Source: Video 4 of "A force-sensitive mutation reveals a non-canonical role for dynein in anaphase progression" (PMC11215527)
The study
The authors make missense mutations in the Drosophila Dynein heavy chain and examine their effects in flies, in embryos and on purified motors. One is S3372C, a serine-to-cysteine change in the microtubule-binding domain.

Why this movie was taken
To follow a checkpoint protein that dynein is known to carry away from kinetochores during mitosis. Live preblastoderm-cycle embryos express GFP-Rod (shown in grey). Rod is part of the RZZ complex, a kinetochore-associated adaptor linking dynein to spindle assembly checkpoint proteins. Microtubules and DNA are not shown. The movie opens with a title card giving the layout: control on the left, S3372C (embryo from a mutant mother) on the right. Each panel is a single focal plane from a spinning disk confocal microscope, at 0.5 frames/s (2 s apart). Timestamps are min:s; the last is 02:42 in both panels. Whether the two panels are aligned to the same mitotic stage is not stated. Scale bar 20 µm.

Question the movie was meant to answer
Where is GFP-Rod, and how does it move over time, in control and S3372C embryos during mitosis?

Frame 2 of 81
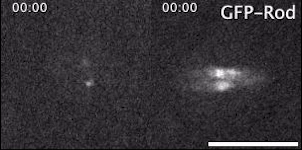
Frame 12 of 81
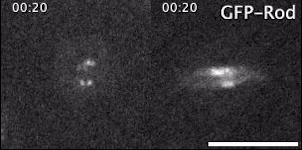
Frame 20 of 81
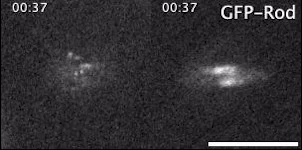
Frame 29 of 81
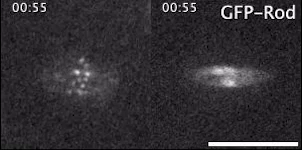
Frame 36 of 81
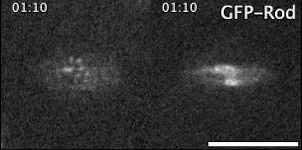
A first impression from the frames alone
Mutant Rod clumps are split across the spindle axis, with no gap resolved between sister columns. Seen: the control metaphase plate (01:36–01:49) has two kinetochore columns facing the two poles, with a dark gap crossing the spindle axis. The mutant never shows that arrangement. Its two Rod clumps sit on either side of the long axis, so the darker strip between them runs along the axis. Inference: this could be an optical section through a ring of chromosomes around a hollow spindle centre, or sister pairs with too little inter-sister stretch to resolve. Low stretch would point to an attachment or tension fault feeding the checkpoint, separate from slow Rod removal. Blur from the bright haze or defocus is an alternative.

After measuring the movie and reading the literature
Mutant Rod clumps hide the sister gap
In one dividing fly embryo with a faulty dynein motor, the checkpoint protein Rod forms two thick clumps on either side of the spindle's long axis, and the gap between sister kinetochores seen in the one control is mostly filled in; the paper's own kinetochore marker, in other embryos, shows the sisters are on average as far apart as normal.

The decisive test, Rod together with a centromere marker in a z-stack of the same mutant spindle, does not exist here. Everything about Rod below rests on one mutant and one control spindle.

When chromosomes are aligned, sister kinetochores face opposite poles, so a kinetochore label normally makes two columns with a gap across the spindle. The first reader noticed that in the S3372C embryo GFP-Rod instead makes two clumps, one on each side of the long axis, and suggested a hollow ring of chromosomes or poorly stretched sisters.

The geometry is real. In 16 of 16 five-frame averages there are two rows across the axis with a partial valley between them, while 17 of 18 control bands at frames 42-56 show two columns. Drift and repeated frames do not account for it. But 'no gap resolved' is too strong: the upper clump splits along the axis convincingly in 2 of 8 ten-frame blocks, at a spacing near the control's. The lower clump never does.

The weak-stretch reading is not supported. The authors measured sister distance with Spc25-RFP in 20 mutant pairs from 8 embryos and 50 control pairs, and found the mean unchanged although more variable. This particular spindle could still be a low one. In the one Video 3 mutant spindle the Spc25 columns are clearly separate, yet dynein (GFP-Dlic) there forms bars along the axis that blunt the gap: a related label can obscure a real gap. One fixed mutant spindle stained for Spindly shows two rows either side of the axis with the sister gap still resolved. That explains the two rows, but it also shows that a bright corona protein need not hide the gap.

My explanation, inferred and about 60% likely, is threefold brighter Rod (Fig S3C) on chromosomes lying each side of the axis in one optical plane, spread along the axis. Defocus alone is disfavoured because clump edges are as sharp as a control spot, but the margin is small: at frames 42-46 modest extra blur erased 4 of 6 control bands. Tilt cannot be tested.

A hollow ring in this spindle cannot be excluded from a single plane, but kinetochores, DNA and Fzy/Cdc20 lie mid-plate in three other mutant spindles, so I give it under one in ten.

Side note: these frames appear in Fig 7C with the same-sized bar captioned 10 um, not 20 um. Figs 7B and 7D fit 10 um better, so the movie caption is probably wrong by twofold.

Overall: a real appearance, already displayed in Fig 7C, whose proposed meaning the paper had directly tested in other embryos.

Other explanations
1. Low inter-sister stretch. FOR: some of 20 mutant pairs in Fig 7B are short (down to about 0.2 um), variance is larger (Levene P=0.001), and this single spindle, in which sister distance cannot be measured, could be a low one. AGAINST: mean interkinetochore distance is unchanged (Fig 7B, 50 control pairs from 7 embryos, 20 mutant pairs from 8). In the 1 Video 3 mutant spindle columns are 21-24 px (2.4-2.7 um labelled) apart, wider than the few control pairs detected (0.57-1.12 um), but pairing is ambiguous and these values exceed the largest mutant pair in Fig 7B (about 2.0 um), so they are qualitative only. About 0.1 as main cause.

2. Ring of chromosomes around a hollow spindle centre. FOR: two rows with a dark axial strip persist for 160 s; Fig S3D shows two rows. AGAINST: no end-on view exists, so the needed test cannot be run; the control Spindly image in Fig S3D also looks two-rowed; mutant Spc25 (1 spindle), histone (1 spindle) and Fzy/Cdc20 (1 spindle, Fig S3F) occupy the plate centre. About 0.1; it could coexist with the best explanation.

3. Defocus or display clipping. FOR: strong haze, early maxima near 248/255, and at frames 42-46 a blur of sigma 3 px already erases 4 of 6 control bands. AGAINST: mutant edges as sharp as one control spot; later, unclipped frames still lack a full gap. About 0.12.

4. Spindle tilt mixing the two sister columns. Cannot be tested in one plane. About 0.08.

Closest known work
PMC11215527 (source; opened, passages and figures; nearest): same mutant, same spindle in Fig 7C, and the direct Spc25 test of sister spacing. What is left as new is only the remark that the dark strip runs along the axis in one spindle.
PMC10418259 (preprint; opened, passages): same Rod build-up, same unchanged mean distance with higher variance.
PMC6027351 (Drosophila Spindly; opened, passages): Spindly knock-down also arrests early embryo spindles in metaphase, and GFP-Spindly lines up as dots at the plate; no Rod clump geometry in the passages read.
PMC5832872 (prometaphase rosette; abstract only): a known ring-like chromosome configuration, but in early prometaphase, not dynein-mutant arrest.
PMC5372006 (congression review; opened, returned passages did not reach ring material).
PMC6224608 (RZZ self-assembly expands kinetochores; abstract only): a known way for RZZ-rich kinetochores to enlarge, but without microtubule attachment, whereas attachments are reported in S3372C.

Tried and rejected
Control blur test: uniform blur must reach sigma 3-5 px or more to erase most of the control gap, more than the mutant's edge sharpness suggests, but the margin is small at frames 42-46. Repeated-frame, drift and saturation checks: no explanation found, though early clipping is possible. Hollow plate in Video 1 histone: transverse profile not hollow. Automatic sister pairing in Video 3: control too dim (1-4 spots per frame) and mutant pairing ambiguous, so qualitative only. Row-by-row Dlic versus Spc25 peaks were noisy; the summed axial profile was used instead. Searches for a described ring or two-clump Rod pattern in dynein mutants found nothing closer.

